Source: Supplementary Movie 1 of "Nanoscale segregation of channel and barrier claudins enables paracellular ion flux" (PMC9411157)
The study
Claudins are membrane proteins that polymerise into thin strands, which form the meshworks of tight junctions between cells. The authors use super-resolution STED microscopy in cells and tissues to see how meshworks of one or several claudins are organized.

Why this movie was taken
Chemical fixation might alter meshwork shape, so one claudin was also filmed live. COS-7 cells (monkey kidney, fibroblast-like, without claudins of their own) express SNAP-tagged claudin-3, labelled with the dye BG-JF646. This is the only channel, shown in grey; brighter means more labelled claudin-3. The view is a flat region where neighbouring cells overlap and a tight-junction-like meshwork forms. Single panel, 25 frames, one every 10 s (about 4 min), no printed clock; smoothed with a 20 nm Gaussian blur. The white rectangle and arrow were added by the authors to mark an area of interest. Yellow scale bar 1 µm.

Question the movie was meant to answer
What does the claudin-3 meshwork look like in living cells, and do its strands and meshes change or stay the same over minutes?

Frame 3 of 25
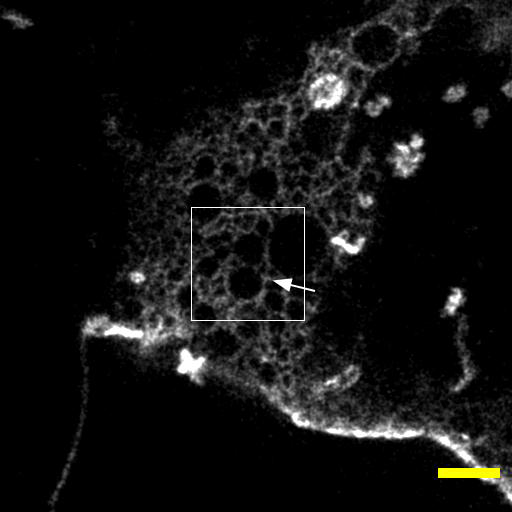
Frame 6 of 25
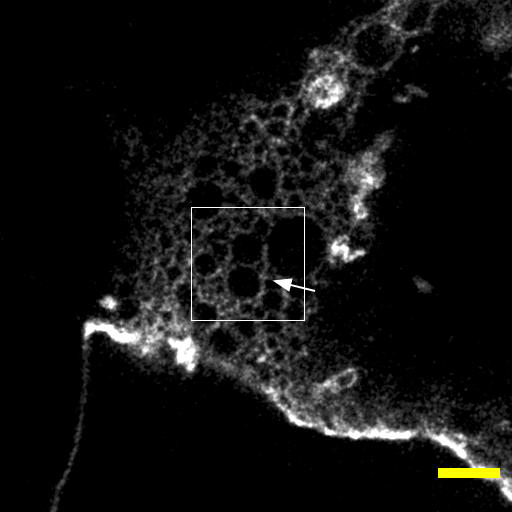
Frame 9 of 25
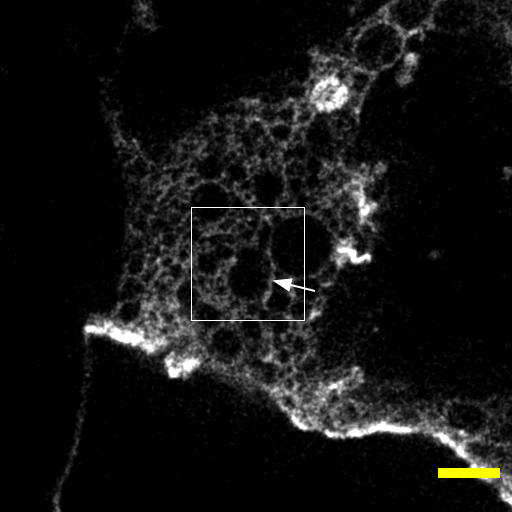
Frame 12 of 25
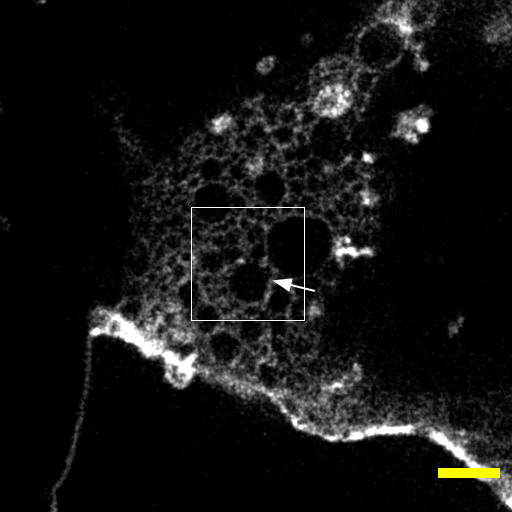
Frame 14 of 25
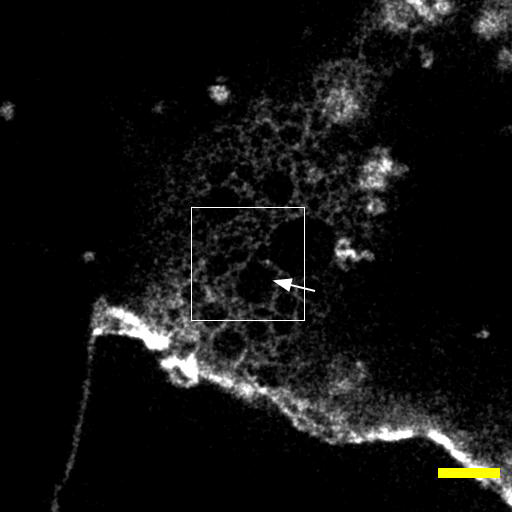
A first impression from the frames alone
The merged mesh does not keep the full outline of the two originals: the upper lobe fills with claudin-3 signal while the lower one becomes a larger circle. Seen: before the loss the two meshes together span about 1 µm from top to bottom; in frames 8 and 9 one irregular opening remains, and by frames 10 to 12 it is a near-circle of about 0.65 µm centred close to the former lower mesh, with fine claudin-3 signal where the upper mesh was. Simple removal of one strand would leave an opening the size of both. Inference: three alternatives deserve testing: surrounding strands were drawn in, a new strand closed the upper end, or the dividing strand was swept upward through the upper mesh, as borders move in a coarsening foam, rather than simply vanishing. The last would change the reading of the event from breakage to strand migration.

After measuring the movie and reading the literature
Merged claudin mesh shrinks as walls move in
In the one clear case in this movie (1 of 1), when the strand between two holes in a living claudin-3 network disappears, the joined hole does not keep its combined size: within about 50 seconds its upper wall moves inward with the network behind it, leaving a rounder hole about a quarter to a third smaller than the two together.

Two neighbouring holes in a claudin-3 meshwork become one when the strand between them disappears. The authors describe a strand break followed by fusion of two meshes into a larger one (Fig. 1e). Is the joined hole as large as its two parents, and if not, why? The cause cannot be tested here: there is one event in one movie, and neither tension, actin nor membrane was recorded.

The joined hole is smaller. Both meshes together covered about 0.50-0.55 µm². The joined hole covered about 0.46 µm² when the strand was first gone (frame 8) and 0.33 µm² four frames later, or 0.39 with a small remnant beside it. That is a loss of a quarter to a third, though the hole stays larger than the lower mesh alone, 0.23-0.27 µm². Its bottom edge stayed put while the top descended, and the upper lobe filled from the top down. Masked drift correction, the stable bottom edge and an empty neighbouring mesh argue against an artefact.

How unusual is this? One-step filling was the second highest of 78 mesh-frames. But 2 of 43 overlapping tracks of other meshes shrank as much over four frames without a known merger. The loss is uncommon, not unique. Searches for further mergers missed even the known one and give no frequency.

The order of events separates the explanations in part. The dividing strand keeps its level through frame 7, is absent from frame 8, and the upper wall then descends. Network above the wall, nearly still before, moves down with it by 9-18 pixels on the right and about 5 on the left. A bright spot strengthens where the lost strand met the left wall. This favours loss of the strand with the network then drawn in. The upward sweep proposed by the reader would run the opposite way, but a jump within the unobserved 10 s is not excluded. Against a simple draw-in, the edge moves farther than the network on the left, fine new signal appears, and an earlier weak gap in the strand (frame 5) caused no inward movement. New strand probably contributes.

Breaking, annealing and bending of live claudin strands are known. The partial closure can be seen in Fig. 1e but is not stated or measured there; Supplementary Fig. 1 holds only stills. What is new is small: a measurement on one event which adds that fusion did not preserve the joint opening.

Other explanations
1. Dividing strand swept upward through the upper mesh (reader's favoured reading), about 10%. Against: it stays near row 265 through f7; in f8 columns 234-250 are dark between rows 242 and 297; later edge motion is downward; its left end stays at row about 260 and a small loop remains on the right. For: a jump of about 390 nm within 10 s, landing beside the old top wall, cannot be excluded. Needs about 1 s imaging, not available.
2. New strand growing across the upper lobe, about 20% as main cause, more likely a contribution. For: signal at row 252 from f10; bead and bridge at rows 258-260 in f12. Against: the network above moves with the edge.
3. Ordinary mesh fluctuation or local cell movement that caused both steps: included in the 40% outside the main explanation, about 5-10%. For: 2 of 43 control tracks shrank as much; a referee raised movement. Against: timing and the one-step filling rank (2nd of 78).
4. Drift, focus or display artefact, under 5%: drift removed, bottom edge and empty neighbour stable, network mean 36 (f7) and 32 (f8-12).
5. STED light damage as trigger: cannot be judged.

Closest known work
Nearest: PMC9411157 (source, opened): same event, reported as break and fusion; new here is only the measured partial loss of area and the inward movement of the network above. PMC7946388 (review, opened): describes Van Itallie 2017, live claudin-2 strands in fibroblasts, constrained by ZO-1, influenced by F-actin, with frequent breaking and annealing; same kind of remodelling, no mesh area after a break in the passages read. PMC6123731 (opened): live claudin-2 strands in Rat1 bend over minutes, partly following membrane and cytoskeleton, and tend to rearrange; fits draw-in, but single strands, not mesh fusion. PMC10970134 and PMC11128289 (opened): nothing on mesh fusion in the passages read. Sasaki 2003 and Van Itallie 2017 were not found by search and not read; they may contain such events.

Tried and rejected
Thresholding with opening and ray casting leaked through dim walls; areas discarded. Unmasked correlation locked onto the drawn box; replaced. Upward sweep tested by kymograph, not supported. Fading tested, rejected as cause. Search for other mergers: first version 0 of 292 pairs, second 3 of 356 (none convincing by eye), but both missed the known event, so they say nothing about frequency. Control tracks weakened the claim that the shrinkage is exceptional. Literature on foam-like coarsening or closure after breaks: nothing found.

